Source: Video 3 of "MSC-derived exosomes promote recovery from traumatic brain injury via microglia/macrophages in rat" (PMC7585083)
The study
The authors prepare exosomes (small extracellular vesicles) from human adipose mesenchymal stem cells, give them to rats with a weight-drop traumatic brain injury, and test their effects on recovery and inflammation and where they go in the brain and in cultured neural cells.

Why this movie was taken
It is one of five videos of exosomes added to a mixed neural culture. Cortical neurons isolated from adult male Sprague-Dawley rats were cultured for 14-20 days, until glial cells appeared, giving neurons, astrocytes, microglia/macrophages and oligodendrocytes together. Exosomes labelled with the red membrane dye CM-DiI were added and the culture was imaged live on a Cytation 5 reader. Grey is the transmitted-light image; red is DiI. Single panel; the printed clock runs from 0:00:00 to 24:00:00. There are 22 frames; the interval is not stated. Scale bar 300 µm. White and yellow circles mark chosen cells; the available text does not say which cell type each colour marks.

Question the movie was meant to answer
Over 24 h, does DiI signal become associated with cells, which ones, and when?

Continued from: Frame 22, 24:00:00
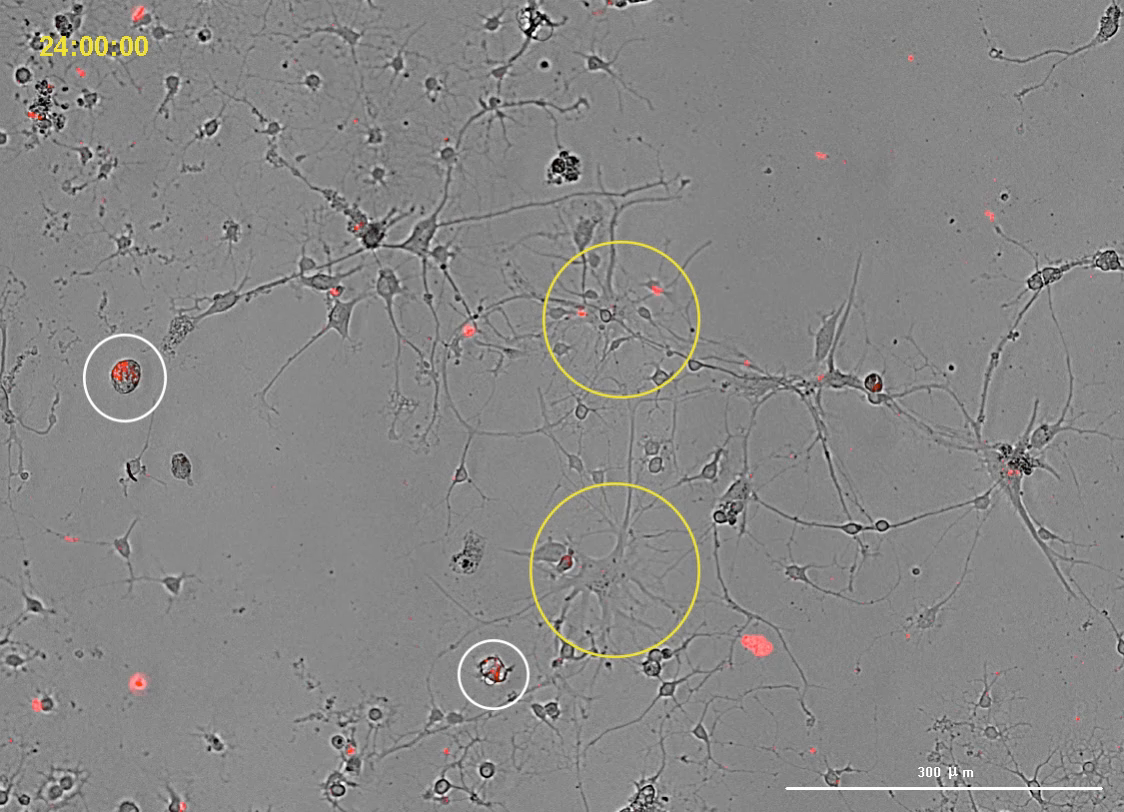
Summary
In this mixed brain culture, compact motile cells, probably microglia or macrophages, gather most cell-associated DiI from the added exosomes, while a few process-bearing, neuron-like cells also acquire and keep some. An uncircled granular body gains signal first, from about 4 h. The left white-circled cell shows specks at 6 h and deposits by 7 h; the lower white-circled group follows at 8 h. By 17 h both hold denser deposits, as does a rounded cell on a process bundle, which suits engulfed membrane collecting in endosomes or lysosomes. Both white-circled cells hold bright stores at 24 h, and the left one is still gaining.

A bipolar neuron-like cell carries a deposit from 7–8 h, large by 12 h, which shifts between soma and process until 24 h. DiI patches also move inward along processes: about 70 µm in the upper yellow circle (1–8 h), and some 85 µm from a process tip to a neuron-like cell body (17–20 h).

In the lower yellow circle, a small cell that arrives beside a flattened cell by 7 h carries clear DiI by 10 h, overlaps the star-shaped cell at 14 h and is back on the flattened cell by 24 h, leaving the star-shaped cell essentially unlabelled.

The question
The movie answers partly. DiI does become associated with cells: compact, granular, motile cells acquire it from about 4–8 h and hold most, as the white-circled cells show at 7, 11, 17 and 24 h. Some neuron-like cells carry lasting label, one from 7–8 h and a large one clearly from 18 h. The radiating cells in the yellow circles gain no clear internal label; signal there is mostly patches on or among processes, or the labelled visiting cell.

Timing is clear to within a frame or two for the circled cells. Cell identity and internalization are not settled, because there are no cell-type markers or optical sections, and DiI cannot distinguish exosomes from dye aggregates or transferred lipid; cells also take up particles of the related dye PKH26 formed without vesicles (PMC12087298).

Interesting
1. Similar-looking granular bodies differ in labelling. One above the upper yellow circle is essentially unlabelled at 24 h and one near the left white circle keeps only faint signal present from time zero, probably autofluorescence, while the white-circled cells fill. Selective uptake by living phagocytes could explain this, but a stationary pile of granular bodies also becomes bright from 16 h, so debris can collect DiI. Moderately confident. Test with a viability dye, a microglial marker, uptake inhibitors and a dye-only control.

2. Processes carry DiI inward toward cell bodies. Retrograde actin flow or endosomal transport could give neurons and glia a capture route that extends far beyond the soma. Confident of the movement, less so of the mechanism. Test with minute-scale imaging, an actin-flow inhibitor and a microtubule inhibitor.

3. The labelled visitor stays on or beside the star-shaped cell for hours without obvious DiI transfer, then returns to the flattened cell. Phagocytes might carry exosome membrane through the network and keep it. Confident about the contact; less so about the visitor's identity between 8 and 10 h and the absence of transfer, given faint specks at 24 h. Test by confocal imaging with separate labels for microglia and astrocytes.

4. The left white-circled cell alternately condenses and spreads (10–14 h) while retaining label. This could reflect active engulfment and migration, or reversible stress from loading. Low confidence in the cause. Test with lysosome and caspase reporters, comparing exosome-treated with untreated cultures.

